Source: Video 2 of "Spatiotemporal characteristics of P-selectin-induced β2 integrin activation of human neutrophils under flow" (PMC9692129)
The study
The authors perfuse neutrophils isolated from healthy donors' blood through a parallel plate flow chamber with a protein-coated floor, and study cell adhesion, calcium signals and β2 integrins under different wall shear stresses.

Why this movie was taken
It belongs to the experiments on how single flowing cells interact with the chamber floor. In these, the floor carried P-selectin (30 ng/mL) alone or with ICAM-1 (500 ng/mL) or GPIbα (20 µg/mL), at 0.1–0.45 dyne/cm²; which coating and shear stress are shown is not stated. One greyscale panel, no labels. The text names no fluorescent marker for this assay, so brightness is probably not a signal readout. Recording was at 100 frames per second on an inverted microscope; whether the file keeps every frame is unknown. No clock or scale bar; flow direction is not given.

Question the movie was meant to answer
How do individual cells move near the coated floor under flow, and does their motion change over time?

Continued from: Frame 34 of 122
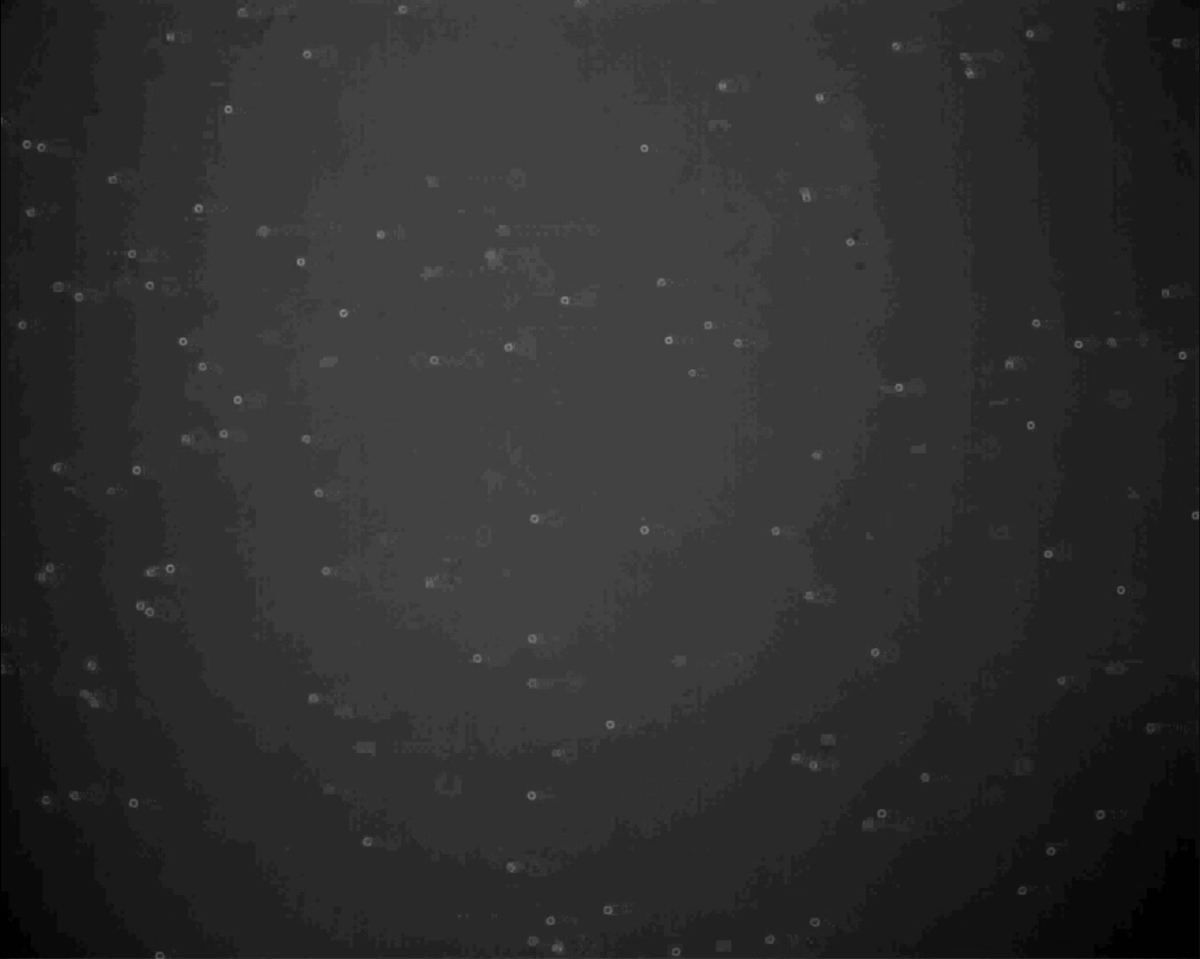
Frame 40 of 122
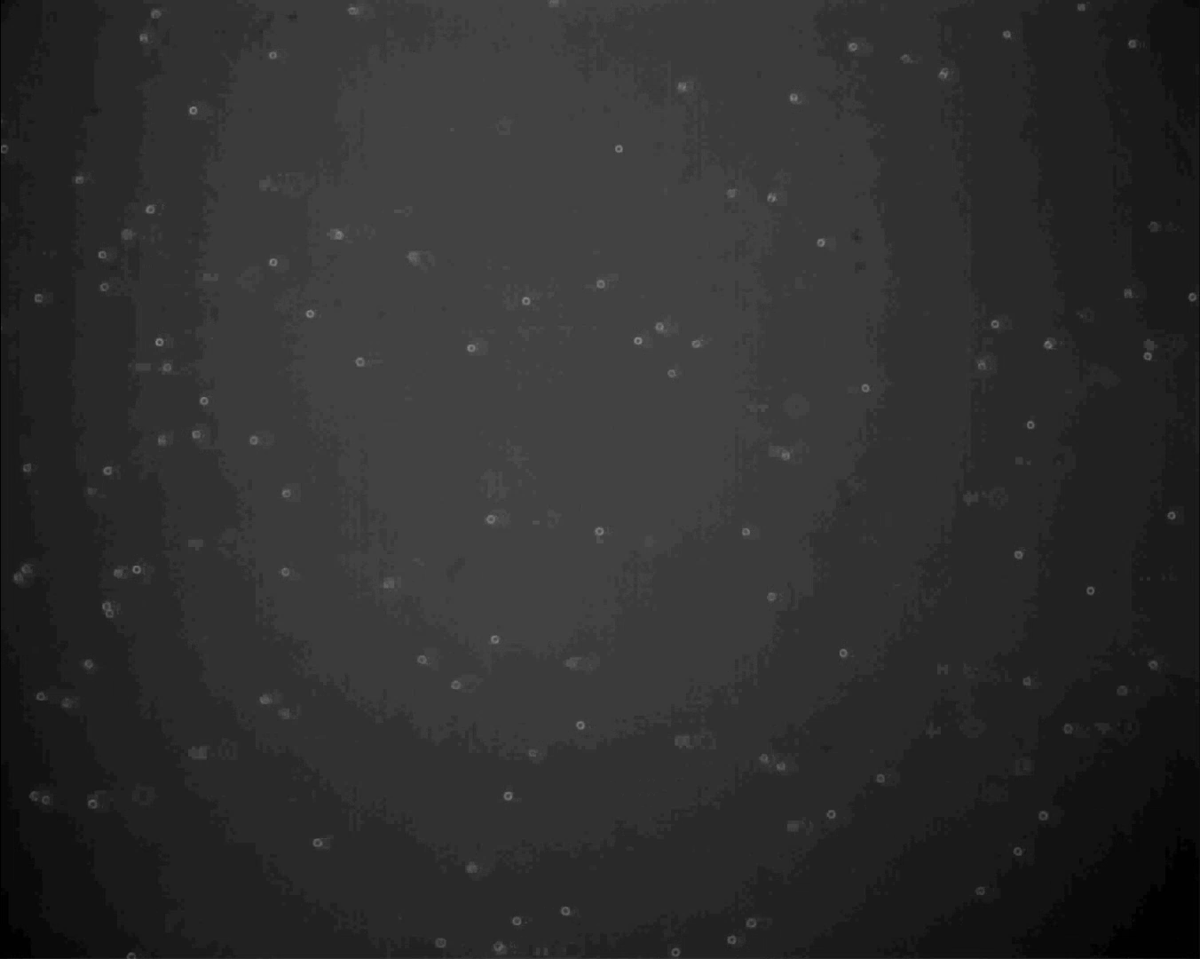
Most neutrophils still drift, but four are held by the floor, and three of these were caught during the movie. The upstream cell and the side cell keep their places, and the second cell near the downstream edge creeps by about half a diameter. That creep could be bond turnover or stretching tethers, but it is too small to call rolling. In other work, pulled microvilli extend and can form thin membrane tethers, which lowers the force on each bond and lengthens its life [PMC8230032].

The longest-held cell near the downstream edge stays put while a drifting neighbour passes so close that their outlines nearly touch, and the passing cell moves on without visibly stopping. In other work, adherent neutrophils capture passing ones through L-selectin–PSGL-1; here no lasting capture follows, perhaps because contact was too brief or the mover rode slightly higher.

The cell that faltered upstream has resumed ordinary drift, so its grip was brief. Most sharp cells move about two to six diameters, with no new arrest. One faster, blurred cell covers nearly twenty and reaches a slower cell, probably in a higher fluid layer.

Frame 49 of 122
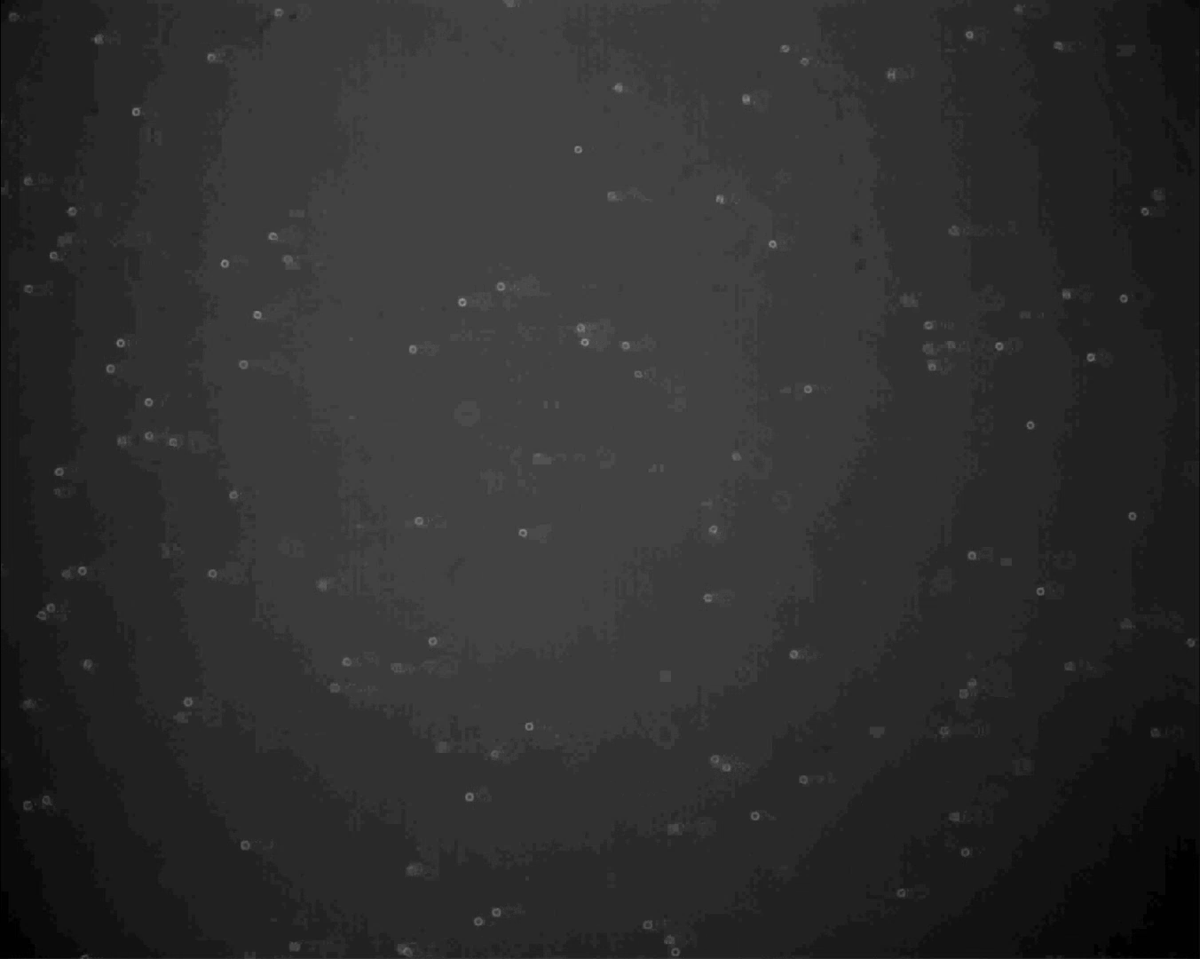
The neutrophils held by the floor keep their grips, with no capture or release in these nine frames. The upstream cell, the side cell and both cells near the downstream edge move by no more than a tenth of a diameter, while most sharp cells cover about four to ten. The second downstream cell, which had crept, is now nearly still, as if its bonds or tethers have reached balance with the drag; that is a guess.

Held cells do not recruit passers-by. A drifting cell runs straight past the longest-held cell, almost in its lane, and keeps its pace over about seven diameters; another passes the side cell just as freely. Lasting L-selectin–PSGL-1 capture is therefore not seen here.

Near the downstream edge, a nearly touching pair changes arrangement gradually: the cell slightly behind slides past its partner and ends about one diameter ahead. A small height difference would explain this; weak, short-lived contact is possible.

A large blurred cell covers more than forty diameters, consistent with a faster fluid layer. Its apparent stops and jumps probably come from video compression and should not be read as tethering.

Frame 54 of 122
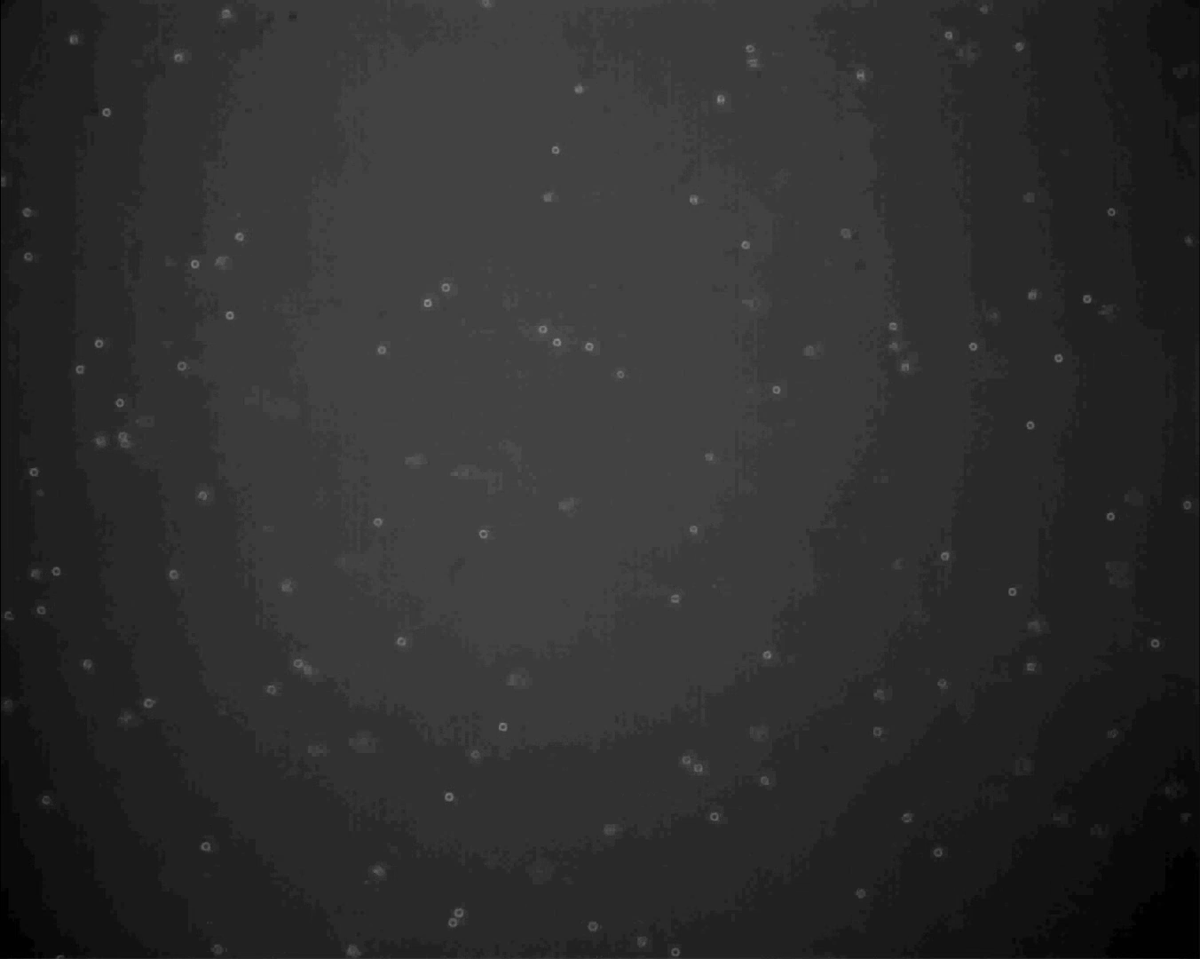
Another drifting neutrophil near the downstream edge is caught. It belongs to the nearly touching pair described earlier: it slows over about two frames, covers about one diameter in all, and then shows no displacement in the last step. Its partner advances about four diameters and leaves it behind, so no lasting cell–cell bond holds them. Nearby drifting cells still advance in the final step, so uneven frame timing cannot explain the halt. New P-selectin–PSGL-1 bonds probably could, but two frames are too few to distinguish arrest from a pause.

The earlier captures last: the upstream cell, the side cell and both previously held cells near the downstream edge do not measurably shift. Five neutrophils are now gripping the floor, more than at the start. Most sharp cells still drift two to six diameters, so this is not yet a slowing of the population.

In two other places a faster cell catches a slower one until their outlines meet; contact or a crossing at different heights are both possible.

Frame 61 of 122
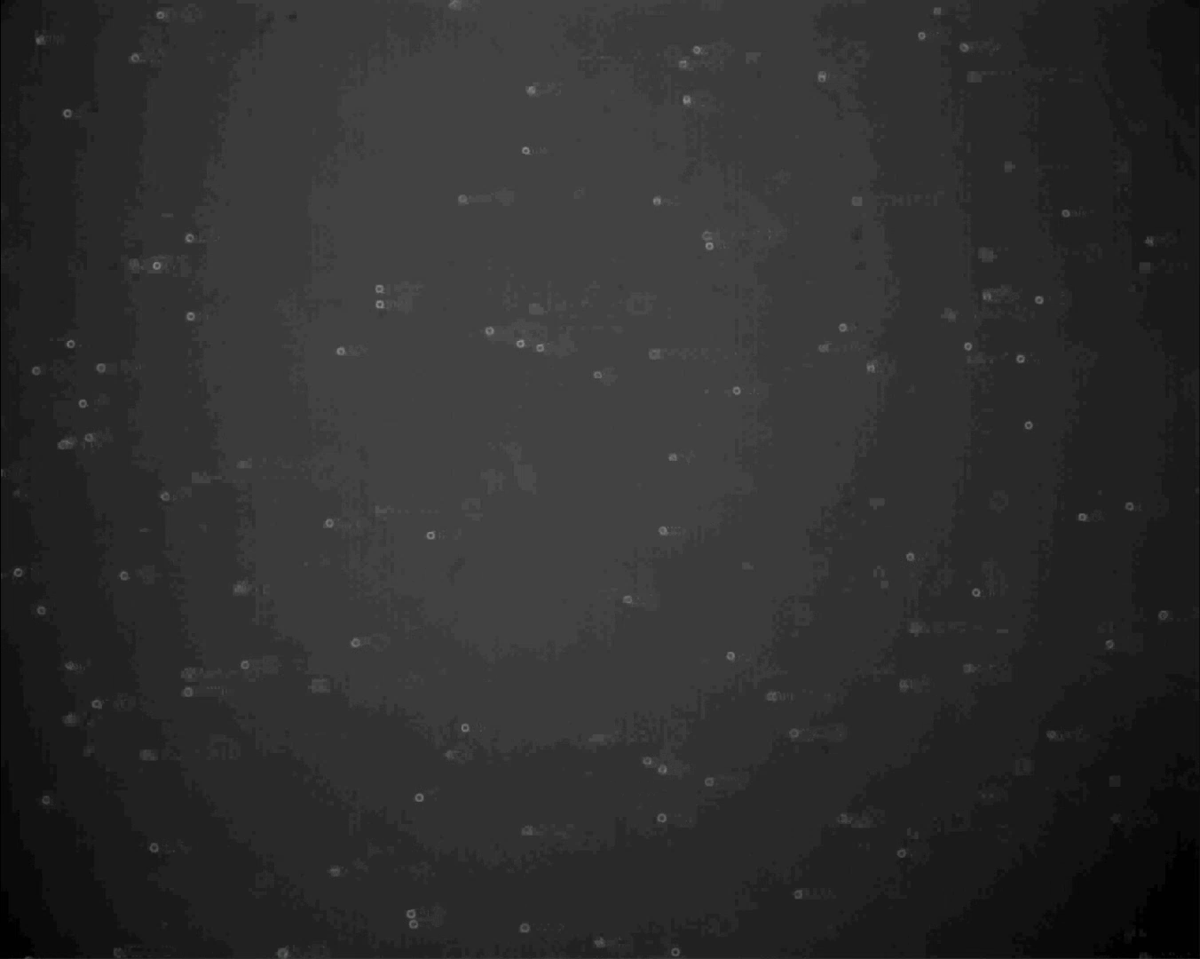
Capture and release now happen side by side. Upstream of mid-field, a drifting neutrophil slows over two frames and then stands still from about frame 56. A fast, blurred cell near the downstream edge brakes abruptly from over a diameter per frame to almost nothing, so blur alone does not prove that a cell is out of reach of the floor. The cell caught there by frame 53 also holds, while a neighbour to its side advances four to five diameters.

In the opposite sense, the cell that had been held near the downstream edge since about frame 28 lets go. It creeps, then speeds up over several frames, ending nearly two diameters downstream. Gradual acceleration fits P-selectin–PSGL-1 bonds failing a few at a time, or a tether paying out.

The side cell and the longest-held downstream cell do not move, and the upstream cell only begins to stir in the last frame. Most sharp cells drift about three to seven diameters, so holding remains the exception. Both recent contacts resolve as crossings, with partners separating without jerking.

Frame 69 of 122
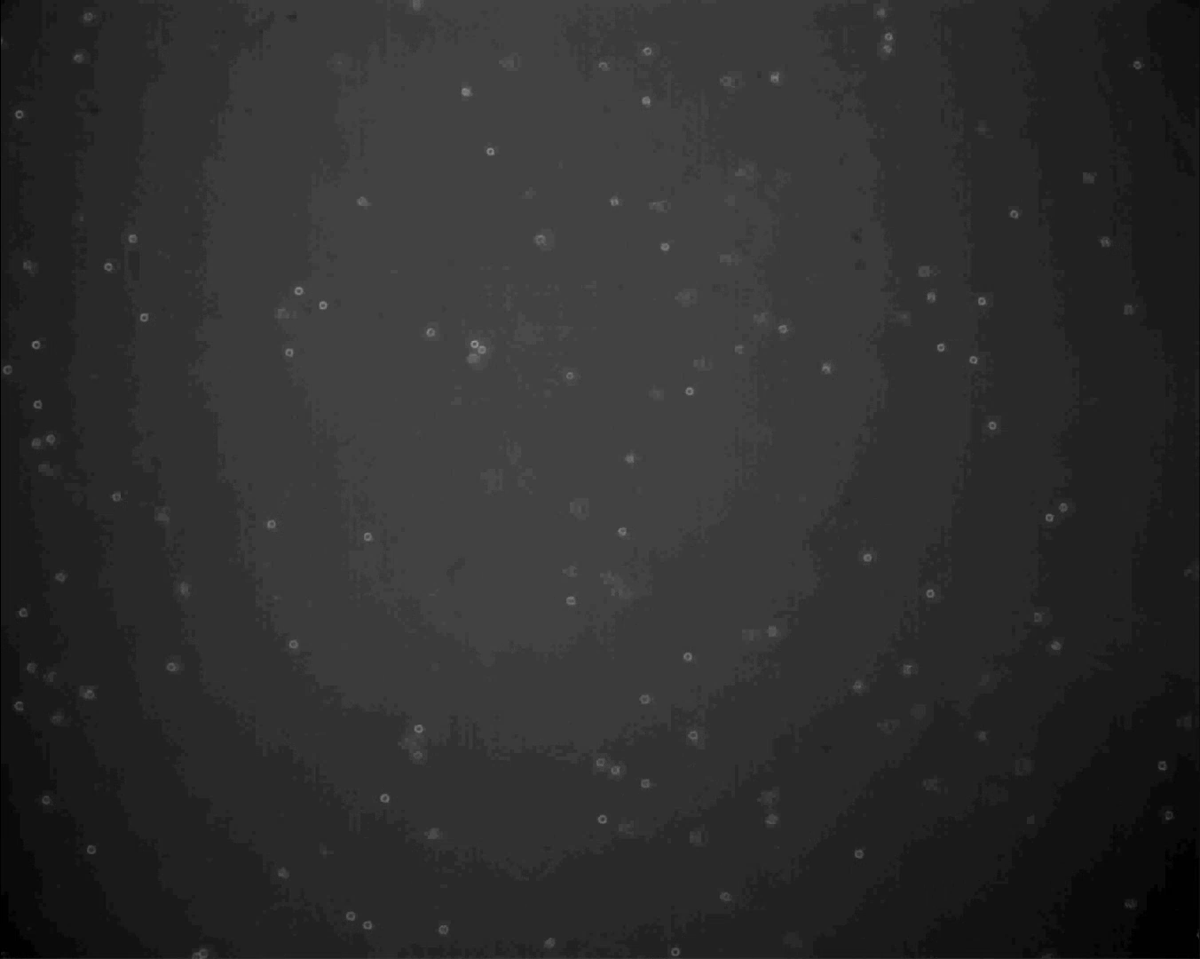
Three held neutrophils let go within a few frames of one another. The upstream cell, still since about frame 33, starts to slip at frame 61 and drifts about four diameters. The cell upstream of mid-field follows and covers about three. The one near the downstream edge stays still for about two more frames, then moves nearly two. Each speeds up over several frames. Failure of a few P-selectin–PSGL-1 bonds under drag would explain these releases, and integrin involvement is not needed, though not excluded. The free cells do not speed up, so a surge of flow is an unlikely common cause; chance is enough for so few cells.

The side cell and the longest-held downstream cell do not shift, so their grips outlast these. The blurred cell that braked near the downstream edge creeps just over one diameter, far slower than before.

Most sharp cells drift about four to nine diameters. Two side-by-side pairs separate smoothly, while another keeps its spacing. Near the middle of the field, two cells and a blurred third come together until their outlines meet; earlier meetings proved to be crossings, so their separation is the test.

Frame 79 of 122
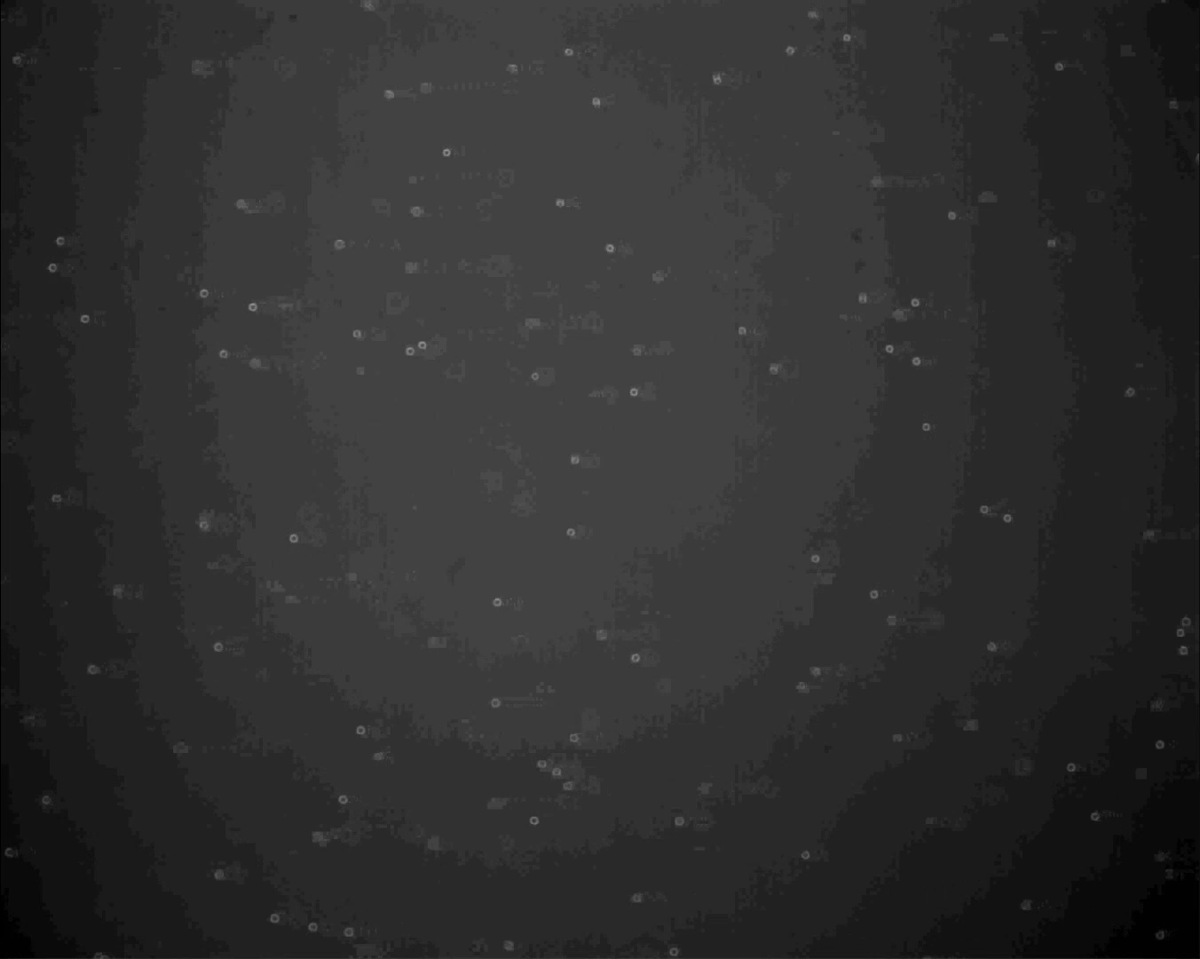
After the releases, only two neutrophils are still gripped: the longest-held cell near the downstream edge and the side cell, which begins to slip in the last frame. The released cells drift off at about the speeds they had before capture, so bonds, rather than slower fluid, had held them. One near the downstream edge has washed out of view.

Two cells show intermediate speeds. The blurred cell near the downstream edge covers only about three diameters in ten frames, against nearly eleven per ten before it braked. Another, near the side and downstream of mid-field, slows to less than half its speed from about frame 73. Brief repeated tethers, or short rolling, could do this; so could sinking nearer the floor.

The trio near mid-field separates, so that contact ends as a crossing: the blurred cell runs about 26 diameters and neither sharp cell stops. Most sharp cells cover about four to eleven diameters.

At 0.45 dyne/cm² or less, a cell skimming the floor should travel only one or two dozen diameters per second, in line with sphere models [PMC4968475]. At 100 frames per second, these steps would mean about seventy. The file therefore probably skips frames, and the shared steps, in ratio about 3:4:5, suggest roughly four recorded frames per shown frame.

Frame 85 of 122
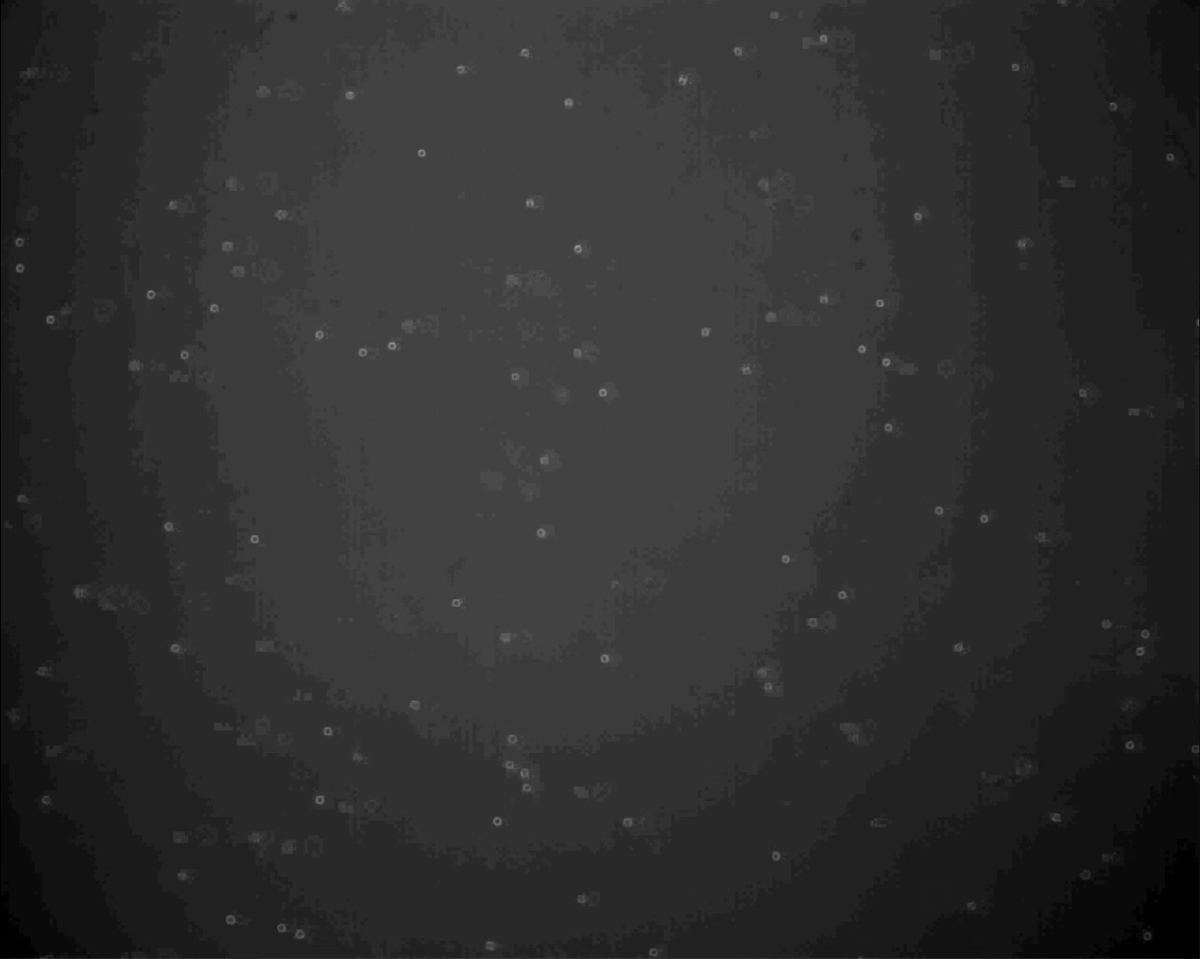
Two drifting neutrophils are caught as another slips. Upstream of mid-field, the cell that was held and released around frames 55–62 slows again and stops by about frame 85, so one cell can tether twice. In the far-upstream corner, a slow drifter advances just over one diameter and is almost still in the last two frames. Both fit new P-selectin–PSGL-1 bonds, because other cells keep their pace.

Meanwhile the side cell, held since about frame 24, slides about two diameters, slower than free cells. Some bonds may still be dragging, or being replaced as others fail. The cell that had slowed downstream of mid-field covers about two diameters, still below its earlier speed. The longest-held cell near the downstream edge does not move.

A group of three at the upstream edge breaks up: one cell covers about nine diameters and its companions four to five, so lasting L-selectin–PSGL-1 bonds are not holding it together. A cluster nearer one side is mixed. Two neighbours keep their spacing while a third gains on them and a fourth draws level, so weak contact between the matched pair is possible, but a shared fluid layer would look the same.

